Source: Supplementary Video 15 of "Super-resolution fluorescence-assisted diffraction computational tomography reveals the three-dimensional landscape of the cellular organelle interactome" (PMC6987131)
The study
The authors build a microscope combining label-free 3D optical diffraction tomography (ODT), which maps refractive index, with 2D Hessian structured illumination fluorescence, and use it to follow organelles in live cultured cells, mainly COS-7 (monkey kidney).

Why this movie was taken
It is one of a set filming mitochondria alongside other organelles. It is a single-panel ODT close-up with no fluorescent label; no drug treatment is mentioned. COS-7 is presumed, as the text does not name the cell for this movie. Grey level shows refractive index difference (Δn, -0.013 black to 0.027 white). In the paper's ODT images, worm-like grey segments are mitochondria, the brightest round spots are lipid droplets, and round vesicles darker than the cytosol are called dark-vacuole bodies. Dim thin tubules can be endoplasmic reticulum. One volume about every 5 s; printed clock (min:s) 00:00 to 08:15. Scale bar 1 µm.

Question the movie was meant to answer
How do a dark-vacuole body and a mitochondrion behave relative to each other over time?

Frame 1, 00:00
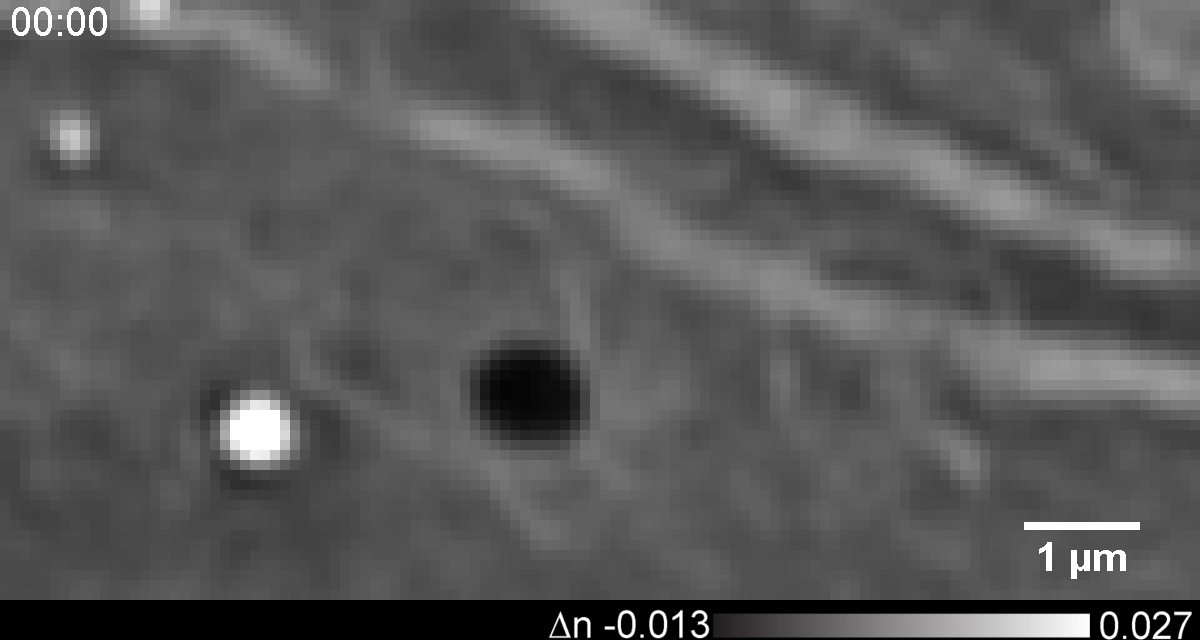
This thin region of a presumed COS-7 cell holds several organelles, told apart without labels by how densely they pack protein, lipid and water. Mitochondria, rich in protein and folded membrane, refract more than cytosol and appear here as two long, roughly parallel tubules, the lower one uneven in thickness and density. Lipid droplets, filled with neutral lipid, are the small round bodies with the highest index. The dark-vacuole body, about 1 µm across, has an index well below the cytosol, so its lumen must be dilute and watery. That would fit a swollen endosome, lysosome or macropinosome, but index alone cannot identify it.

In mammalian cells, motors carry such organelles along microtubules, and membrane contact sites, often involving ER, can hold them together for exchange of lipids and ions or to mark sites of mitochondrial division. The movie asks whether the vacuole and a mitochondrion meet, and whether either moves or changes shape when they do.

At the start they are apart: the vacuole is round, with little sign of deformation, and over 1 µm of cytosol separates it from the lower mitochondrion. A faint thin tubule, possibly ER, runs from near that mitochondrion to the vacuole's flank, but one frame cannot show whether it links them.

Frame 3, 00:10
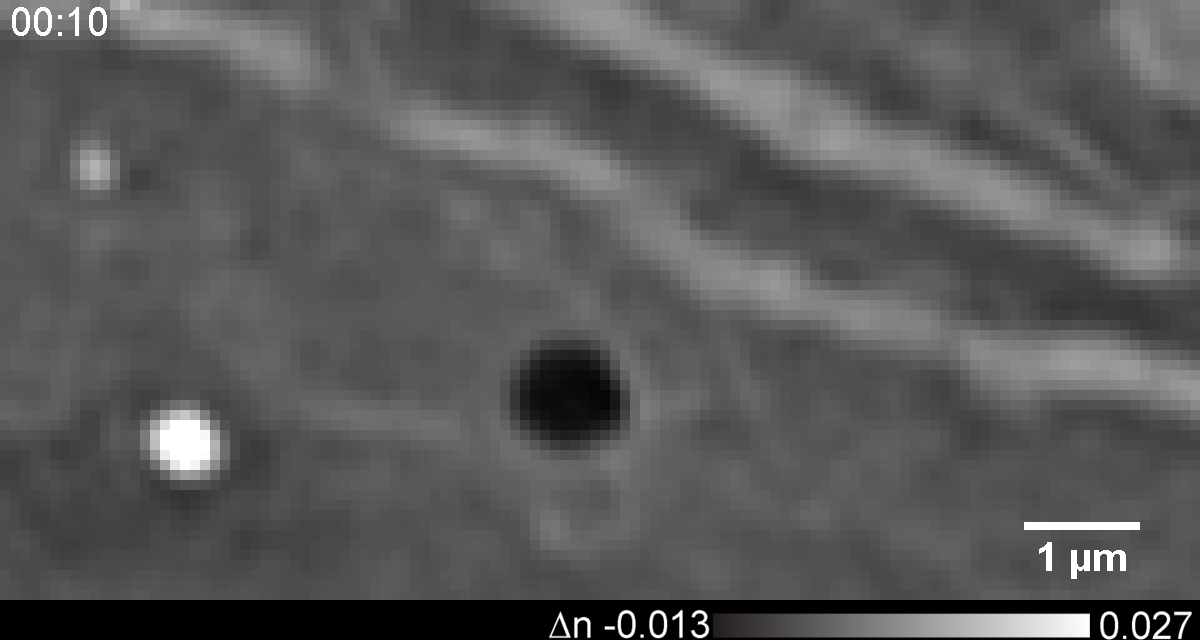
The vacuole is mobile: over 10 s it shifts about 0.3 µm, mostly in the first 5 s, bringing it slightly nearer the lower mitochondrion, though most of a micrometre of cytosol still separates them. It stays round, so nothing visible is stretching or squeezing it.

The dense lipid droplet moves about 0.6 µm the opposite way while both long mitochondria largely hold their positions, so this is not drift of the whole cell. The organelles move independently, probably through motor transport, pulling by attached membrane or cytoskeletal jostling; two short steps cannot separate these.

Thin ER-like strands rearrange around them. The faint process at the vacuole's flank changes course, another strand now runs toward its opposite side, and a small loop is visible beneath it. ER tubules in cultured cells remodel within seconds, but strands shifting in depth could look similar. A tubule tethering the vacuole to the mitochondrion remains unproven.

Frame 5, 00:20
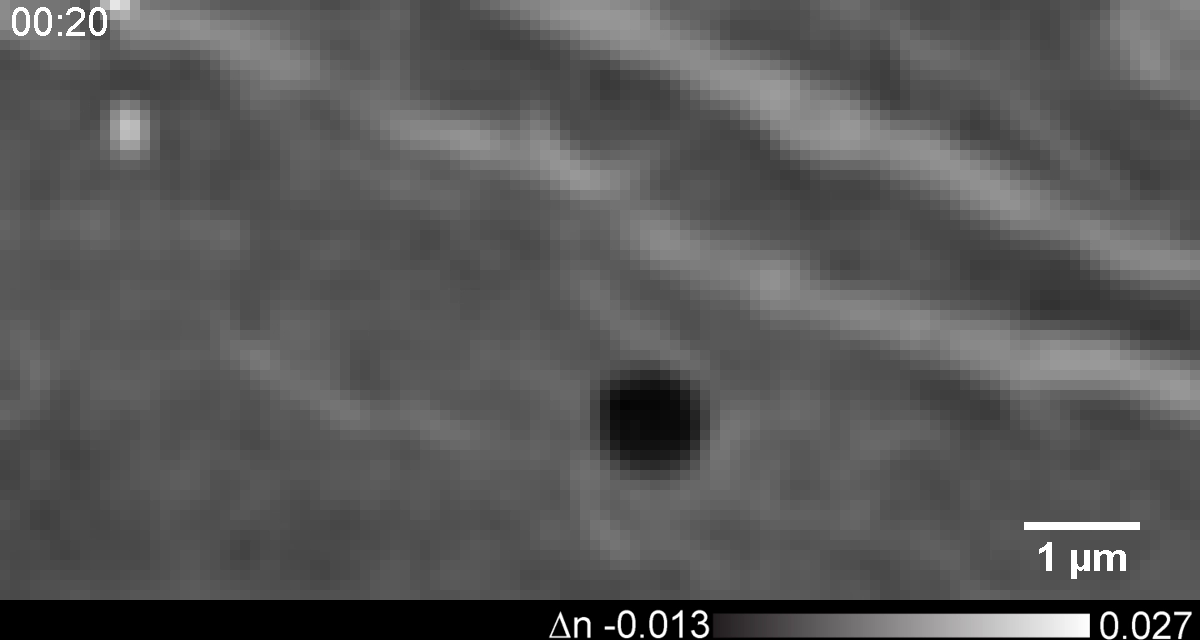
The vacuole is now travelling in a sustained way: it covers about 0.75 µm in 10 s, in two similar steps of about 0.4 µm. Its path runs mostly alongside the lower mitochondrion, so the gap narrows only slightly and about 0.8 µm of cytosol remains. This persistence makes motor transport along a microtubule more likely, though no track is visible. An ER-like strand now lies along its mitochondrion-facing side, and the loop beneath it has become a curved strand, so the surrounding membranes probably move or remodel as it passes.

The lower mitochondrion flexes without touching the vacuole. A weak stretch, about 30% less dense than its neighbours since the start, becomes visibly offset at 00:15 and gains a small spur by 00:20, but its density does not fall. This could be an early constriction, but a tubule bending out of the plane would look similar.

The dense lipid droplet disappears between 00:15 and 00:20, too fast for lipid consumption; it probably moved out of view. The smaller droplet reverses direction, as organelles often do when opposing motors compete.

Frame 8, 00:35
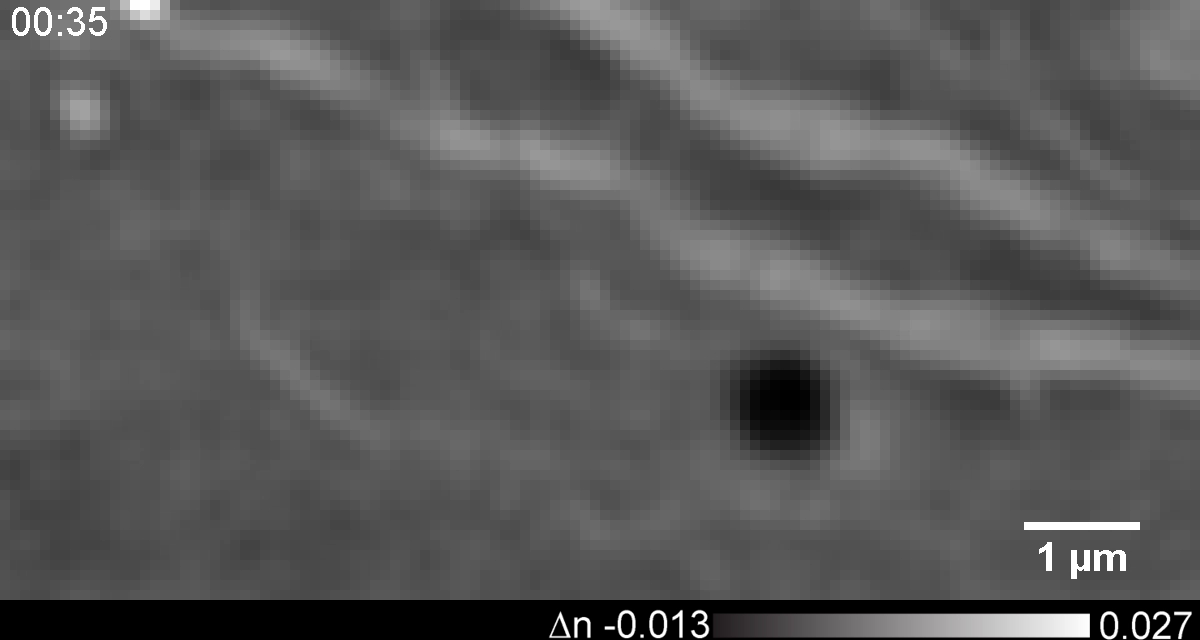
The vacuole closes in on the lower mitochondrion in an uneven run, leaving about 0.4 µm of cytosol instead of 0.8. It first advances about 0.4 µm alongside the mitochondrion, then sidesteps about 0.25 µm toward it by 00:30, and finally jumps nearly 0.8 µm along it by 00:35. Pauses and bursts like these suit motor transport with changes of track or motor engagement. The vacuole stays round and the mitochondrion shows no local dent, so there is no sign of contact yet.

The ER-like strand beside the vacuole stays behind as a short fragment, so it was not a firm tether pulling it along. Slightly denser material now lies at its leading side, perhaps ER or crowded cytoplasm, though an optical halo is possible.

The mitochondrion's weak stretch stays bridged throughout, though it is slightly paler at 00:30 and 00:35, and its offset smooths out again. That gives no sign of division, and bending in depth fits as well as a stable thin region. The small droplet still shuttles back and forth, independently of the vacuole.

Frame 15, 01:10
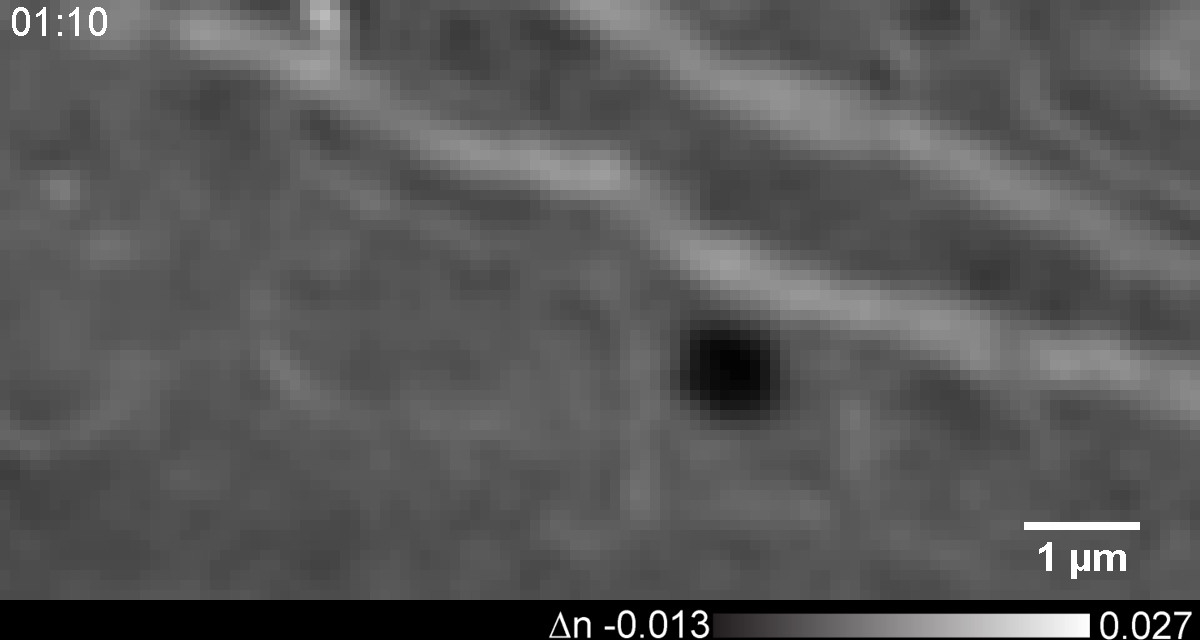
The vacuole stops advancing and begins shuttling beside the lower mitochondrion. It moves another 0.35 µm ahead, pauses, jumps back almost 1 µm between 00:45 and 00:50, creeps forward again and retreats about 0.4 µm by 01:10. Such reversals fit opposing motors, probably dynein and kinesin, though a recoiling tether or cytoskeletal pull could also reverse it. It stays close to the mitochondrion, with only about 0.2 to 0.3 µm between them from 00:40 on, near what this imaging can resolve. Contact is therefore possible, but the mitochondrion does not follow its excursions, so any link must be loose or slide.

The denser material at the vacuole's leading side remains behind as a strand when the vacuole retreats. It is therefore a separate structure, probably ER, rather than an optical halo. Another strand now flanks the opposite side.

A dense lipid droplet has also moved onto the same mitochondrion well behind the vacuole, on the near stretch; overlap alone does not show attachment.

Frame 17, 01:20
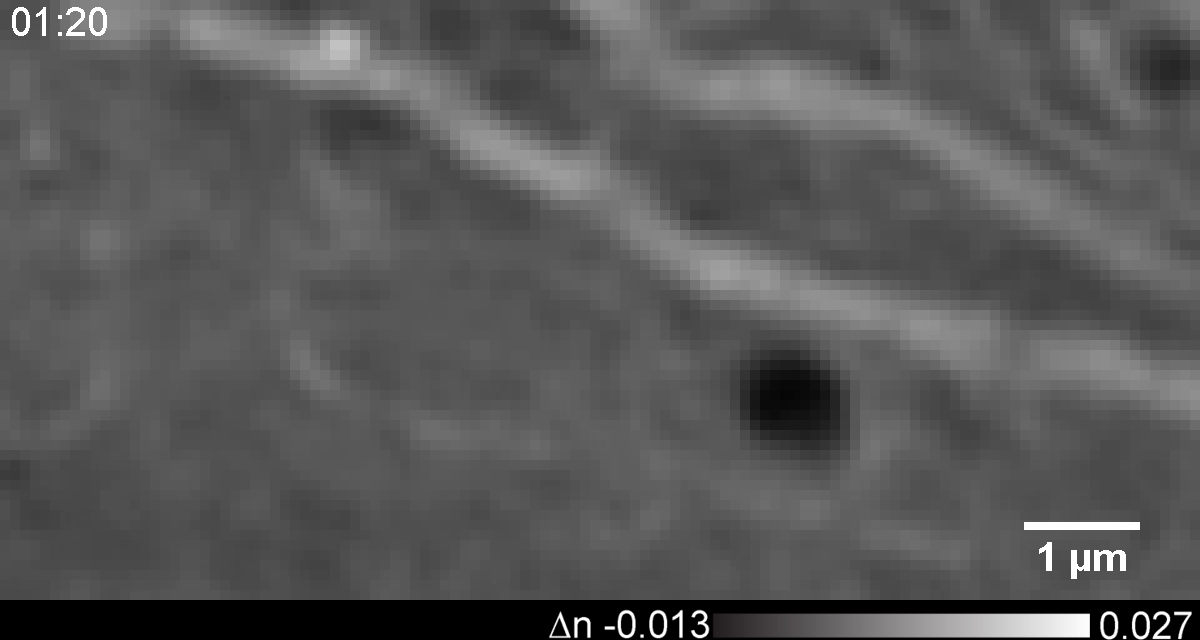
The vacuole reverses again and resumes travel along the lower mitochondrion, about 0.2 µm in the first 5 s and 0.4 µm in the next. It keeps the same narrow gap of about 0.25 µm at 01:15, then runs slightly outward and widens it to roughly 0.35 µm by 01:20. A brief contact cannot be excluded, but neither a stable tether nor a local dent appears. Opposing motors remain the likeliest cause of the renewed advance. The vacuole stays round and comes up against the strand on its leading side, while the one behind fades, probably by remodelling or leaving focus.

The mitochondrion flexes on its own: its kink behind the vacuole straightens by 01:15 and partly returns. The upper one bends too, though no vacuole is beside the bend, so cytoskeletal forces probably move both. A hook-like body briefly sits on the lower mitochondrion at 01:15, and a dense droplet overlaps it farther back at 01:20; whether these are the same object is unclear.

A second low-index body appears beyond the upper mitochondrion at 01:20, probably moving in from outside the view or another depth.

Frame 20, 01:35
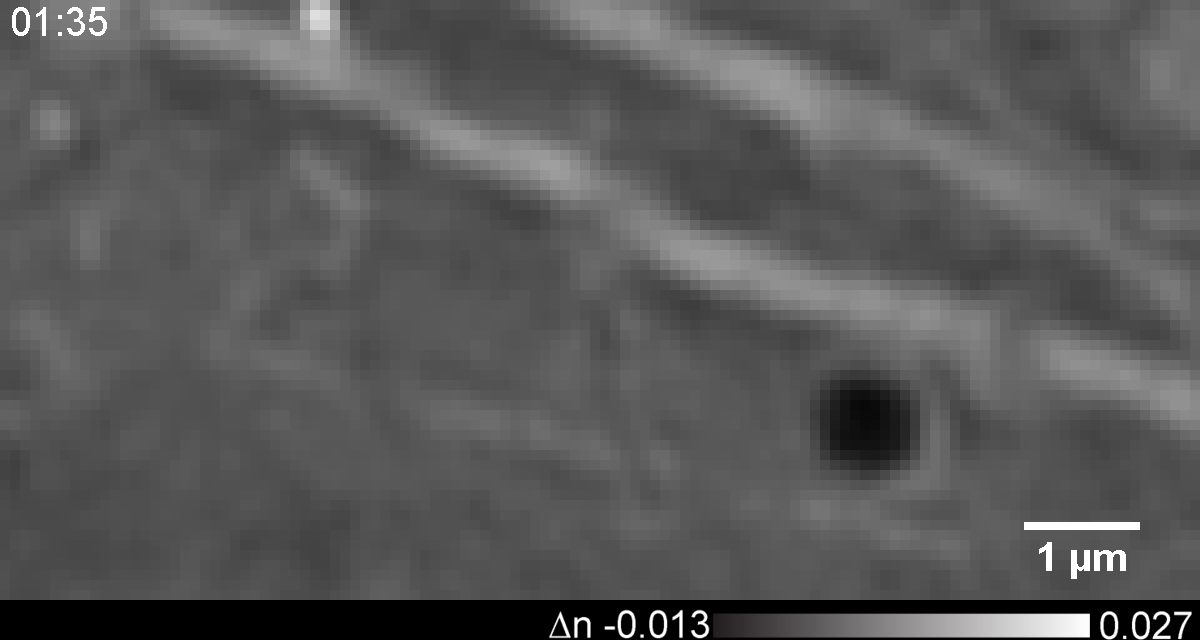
The vacuole keeps advancing along the lower mitochondrion, covering about 0.7 µm in 15 s: two slow steps, then a longer one of about 0.35 µm. It stays round, and roughly 0.35 µm of cytosol remains between them, so it travels beside the mitochondrion without visible attachment. The thin strand at its leading side now curves around it and moves with it, so it may be ER being pushed or held by contact; a partial optical halo is harder to exclude than I suggested earlier.

Ahead of the vacuole, a second pale stretch in the mitochondrion, separate from the kink behind the vacuole, looks like a break by 01:35, with about one third of its neighbours' density. The nearer side bends outward as a short spur, offset from the farther segment. Division is possible, but two separate mitochondria with neighbouring ends, or a bend in depth, would fit too.

The second low-index body, if it is the same one throughout, sweeps past the upper mitochondrion at roughly 0.35 to 0.75 µm/s and leaves view, a speed typical of motor transport. The upper mitochondrion flexes as it passes, though cause is unproven.

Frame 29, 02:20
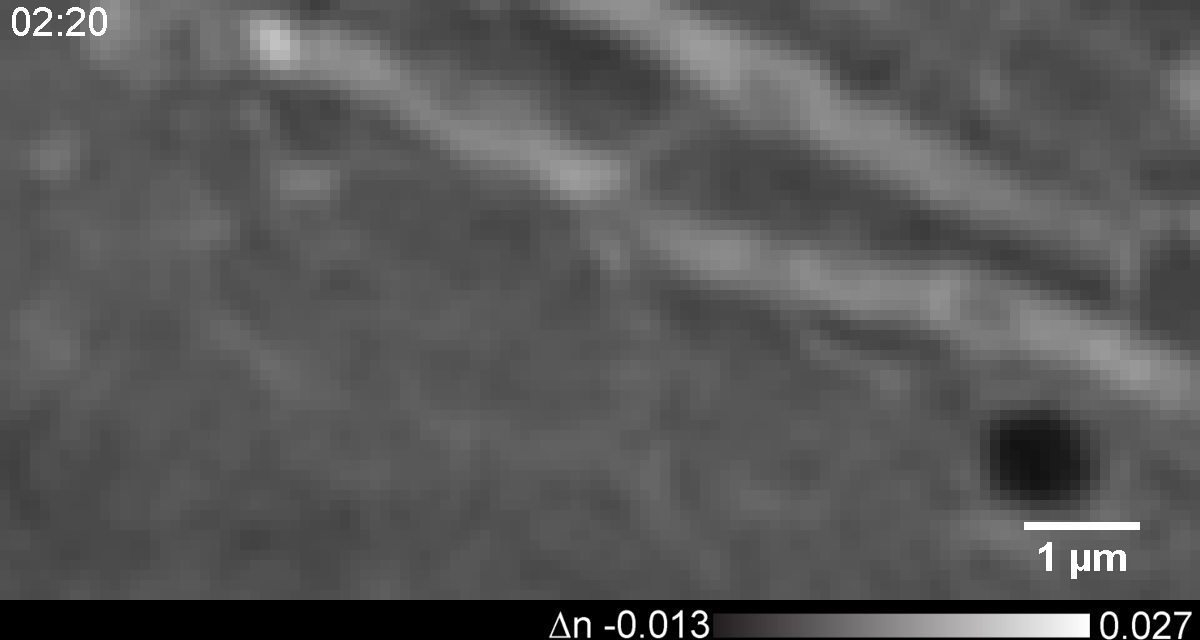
The vacuole stalls beside the lower mitochondrion, then escapes quickly. It creeps forward about 0.4 µm by 01:50, slips slightly back, and barely moves from 02:00 to 02:10, with so little cytosol between them that contact is possible. It then covers about 1.2 µm by 02:20 and veers outward, leaving a gap of roughly 0.4 µm. A transient tether, a crowded track or balanced opposing motors could each cause such a pause; the sudden run suggests motors re-engaging. The mitochondrion is not dragged along, so any contact was weak or easily released.

The mitochondrion's break at 01:35 fills in by 01:50 and stays bridged, leaving only a paler patch at 02:20. Completed division there now looks unlikely; bending in depth fits best, though fusion or overlap of two ends is possible.

A thin strand, probably ER, remains along the mitochondrion behind the departed vacuole. The upper mitochondrion's far stretch fades, and from about 02:00 it seems to end within view, having either retracted or tilted out of the plane.

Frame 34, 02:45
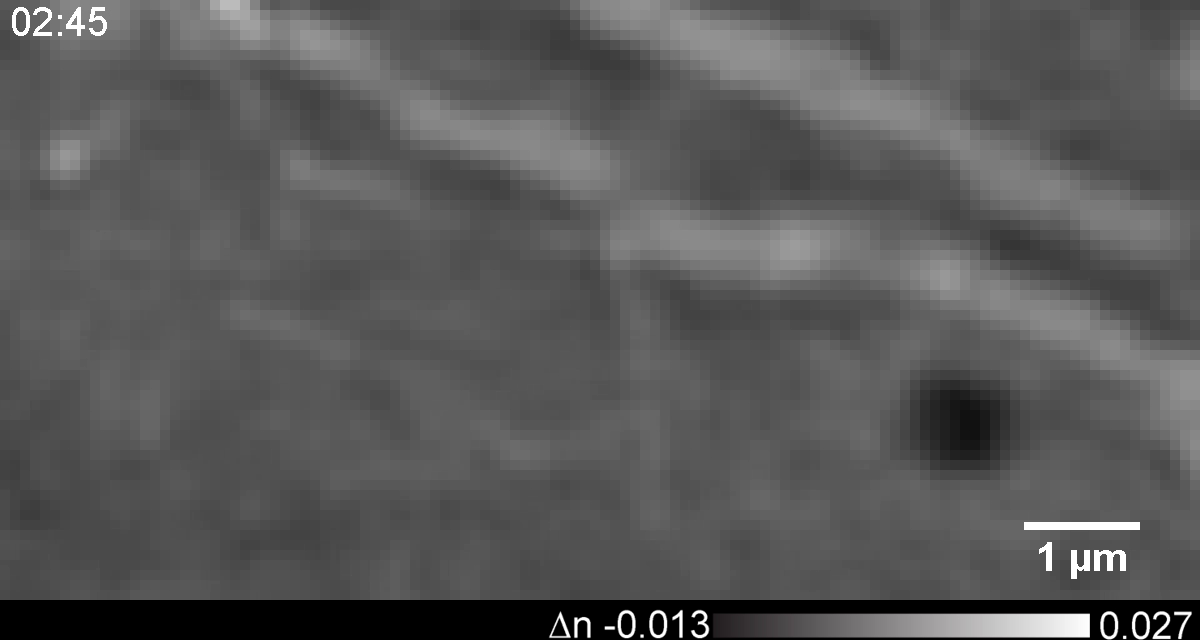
The vacuole fails to keep going and retraces its path beside the lower mitochondrion, as expected if opposing motors still compete for it. It moves back about 0.3 µm by 02:25, edges forward slightly until 02:35, then retreats about 0.6 µm by 02:45. The gap stays near 0.45 µm and widens slightly to about 0.55 µm, so these reversals take place without contact. The vacuole becomes slightly angular between 02:25 and 02:40, then looks rounder and smaller; membrane pulling or crowding could deform it, but a shift in depth could also change its outline.

The mitochondrion remains undragged. Its pale patch is ring-like, with a paler centre, from 02:20 to 02:35. By 02:45 that site is dense again, while a faint stretch lies between two dense spots about 1 µm nearer; a hollow or looped region, an overlying vesicle or tilting could explain these changes. Its kink farther back, bridged at 02:30, is again an offset gap. Constriction is possible, though earlier refilling favours bending in depth.

Thin branching strands, probably ER, sharpen around the mitochondrion: one descends from the kink, and another crosses from the kink to the upper mitochondrion until 02:35. The strand left behind the vacuole fades. The upper mitochondrion now shows a clear blunt tip, supporting a true end within view.

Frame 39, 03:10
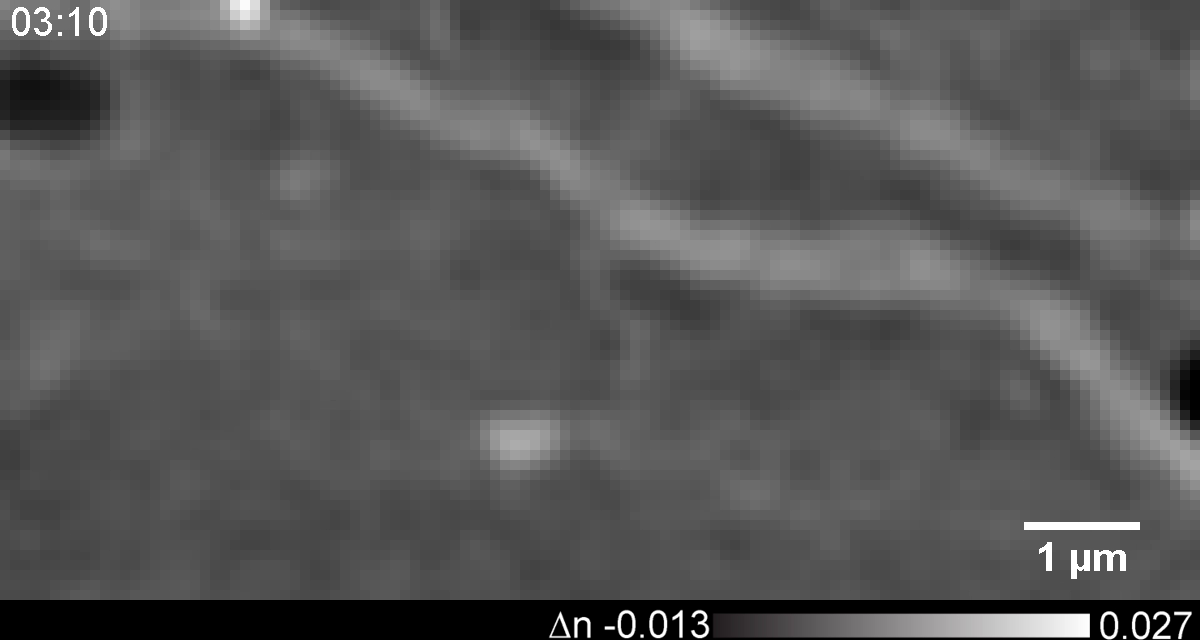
The vacuole switches from hesitant shuttling to a sustained run back along the lower mitochondrion, covering about 8 to 9 µm by 03:05 before slipping forward slightly by 03:10. Its average speed of roughly 0.25 to 0.55 µm/s fits motor transport, with one motor set probably prevailing. The vacuole passes so close to the mitochondrion at 02:55 and 03:00 that contact is possible, yet it neither stops visibly nor dents or drags the mitochondrion. Its elongation could reflect pulling or squeezing, though movement during acquisition could contribute.

The mitochondrion becomes continuous across the kink by 02:50, before the vacuole reaches it, and its pale stretch also fills, so completed division is unlikely at either site. Its far end swings outward by roughly 0.4 µm by 02:55, with no vacuole visible beside it, and farther by 03:10, when another low-index body enters on its inner side. The mitochondrion may be bending by itself, or that body may already have been pressing on it beyond the view; whether it was seen earlier is unknown.

A branching strand, probably ER, gives way to a curved one beneath the passing vacuole, suggesting displacement or remodelling. A lipid droplet first travels opposite to the vacuole, then shuttles, arguing against bulk flow.

